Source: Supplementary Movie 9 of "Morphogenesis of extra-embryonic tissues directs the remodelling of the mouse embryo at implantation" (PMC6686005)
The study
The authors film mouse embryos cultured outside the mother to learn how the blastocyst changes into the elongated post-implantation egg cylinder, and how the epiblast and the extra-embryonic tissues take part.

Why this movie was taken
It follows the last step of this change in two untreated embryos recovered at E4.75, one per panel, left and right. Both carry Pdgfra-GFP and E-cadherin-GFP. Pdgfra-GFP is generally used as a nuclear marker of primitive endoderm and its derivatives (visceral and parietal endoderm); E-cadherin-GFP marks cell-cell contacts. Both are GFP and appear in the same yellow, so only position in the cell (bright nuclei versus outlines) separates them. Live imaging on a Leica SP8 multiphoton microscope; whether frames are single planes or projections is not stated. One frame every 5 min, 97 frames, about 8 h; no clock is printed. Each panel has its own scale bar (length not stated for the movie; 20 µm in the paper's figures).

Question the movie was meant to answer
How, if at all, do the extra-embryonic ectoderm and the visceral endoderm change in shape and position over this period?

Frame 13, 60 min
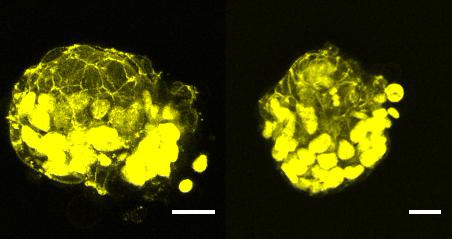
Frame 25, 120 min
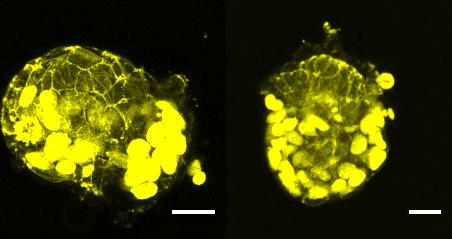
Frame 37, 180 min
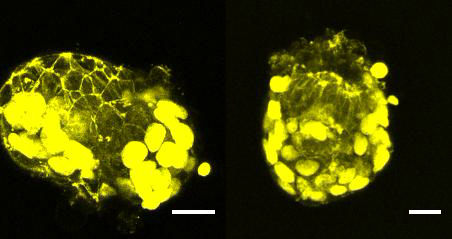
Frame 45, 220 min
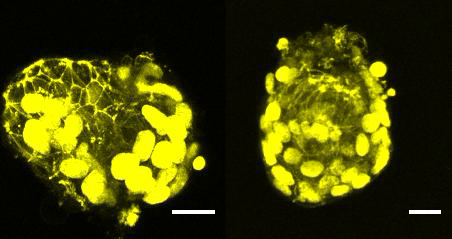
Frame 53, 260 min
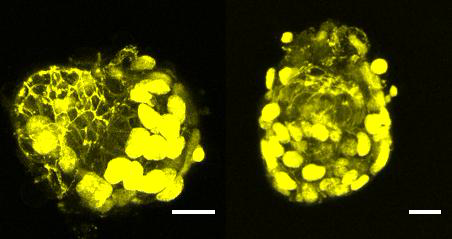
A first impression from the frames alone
The E-cadherin-rich rim stays convex or flat while it sinks; no concave furrow appears. In the frames, the dome's small cells give way to tall cells between about 130 and 160 min. The E-cadherin-rich line at their upper ends arches outward at 150-160 min and only flattens or slopes by 180-220 min. It never dips into a pit or cleft. Established knowledge: buckling driven by apical constriction usually produces a concave furrow at some stage. Inference: the sheet may sink by flattening, by cells lengthening or by polarity reorganisation, or be pressed in as flanking endoderm rises, without a true fold. This bears on the disagreement between folding and polarity-inversion models. The furrow could also lie in another plane.

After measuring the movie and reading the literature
Sinking placental tissue shows no central furrow
In one view of one mouse embryo, the middle of the bright upper edge of the future placental tissue stays arched outward while it sinks and is covered by dimmer tissue, but shallow dips and pits in unpublished neighbouring planes cannot be excluded.

The tests that would settle this cannot be run: neighbouring planes, a polarity or myosin marker, and a second embryo in the same view are not published. What follows concerns one embryo in one view.

When the mouse blastocyst becomes the egg cylinder, the extra-embryonic ectoderm moves from the surface to the inside. The source paper says it folds in by apical constriction. The first reader noticed that in the right embryo of Movie 9 its bright upper rim never forms a pit.

For the centre of the rim that is right. It is convex in 21 of 21 frames between 120 and 220 min, while it sinks by about 20 pixels against a fixed distal tip. Artificial dips show the limit: only those of 4-8 pixels early and 10-12 pixels later, up to about 7 um, would be found. A shallow furrow remains possible.

Several measurements speak against the stronger wording. A wider trace loses its convexity by 195 min because bright spots stand above the left shoulder. A dark wedge separates rim and right flank at 145-165 min. And the centre does not flatten; it tilts. The view also jumps at frames 21-22.

Sinking, convexity and covering by dim tissue are seen; their cause is untested. 'No pit here' does not imply 'no fold', since a depression at the side or in another plane would look the same. I favour covering from the margins, at about even odds. The paper's en-face stills, in which exposed ectoderm shrinks to a patch and vanishes, fit that, and so does the folding model. Polarity inversion and a slow tilt of the embryo remain open. Lengthening of the cells is not favoured, because the distance from rim to lower band shrinks; constriction could not be measured. Other movies do not help, and one Movie 8 embryo has a puckered top late on.

The paper prints this same embryo in Supplementary Fig. 10c, with arrows for the start of folding on a plainly convex dome, without comment on its shape. Its fixed 'folding' sections are nearly flat or slightly dipped. The broader idea is already published: PMC10157138 reports no folding in intact embryos and proposes polarity inversion, while PMC1978209 and PMC8826647 describe a depression or invagination. 

What is left as new is one curvature measurement in one embryo: a modest note on an existing dispute that the original z-stacks could settle.

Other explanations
1. Polarity inversion without a fold (about 20%). For: no central furrow; reported in PMC10157138. Against: no polarity marker here; ROCK inhibition blocks the process in the paper, though this does not separate the models by itself.
2. Change of plane or tilt (about 25%). For: view jumps at frames 20-22 and 24; the view goes from surface nuclei to section-like. Against: after frame 22 the tip stays fixed and the rim moves smoothly; a slow tilt is still possible.
3. Shallow central furrow by apical constriction, in this plane (about 5%). Against: 21 of 21 frames convex. For: dips under 4-12 px would be missed, and the paper measures shrinking apices in other embryos.
4. Cell lengthening as the cause of sinking: not favoured, since the rim-to-band distance falls by about a third, but the band is only a proxy for the cell bases. 
Constriction could not be tested: boundary counts at six depths (4-10 per 63 px) show no usable trend.

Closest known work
Nearest: PMC10157138 (opened) reports no ExE folding in intact embryos or live culture, attributes fold-like structures to damage when Reichert's membrane is removed, and proposes polarity inversion. Same: no furrow, tall crowded cells. Differs: it does not measure this movie. Left as new: only a curvature measurement in one published embryo.
PMC1978209 (opened): original folding model, with a transient actin-rich depression; opposite.
PMC8826647 (opened): invagination by apical constriction after tension release; opposite.
PMC7816124 (opened): restates folding by apical constriction.

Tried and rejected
Wide-window outer-edge trace: after about 300 min it jumps to other structures, so the late concavity is not used; its loss of convexity at 195-215 min is kept as evidence against. Boundary counts as a constriction test: too noisy. Drift as the cause of sinking: not supported, the tip is fixed. Movies 6, 8 and 10 as repeats: unsuitable view, stage or clarity. First scale-bar measurement failed, redone.

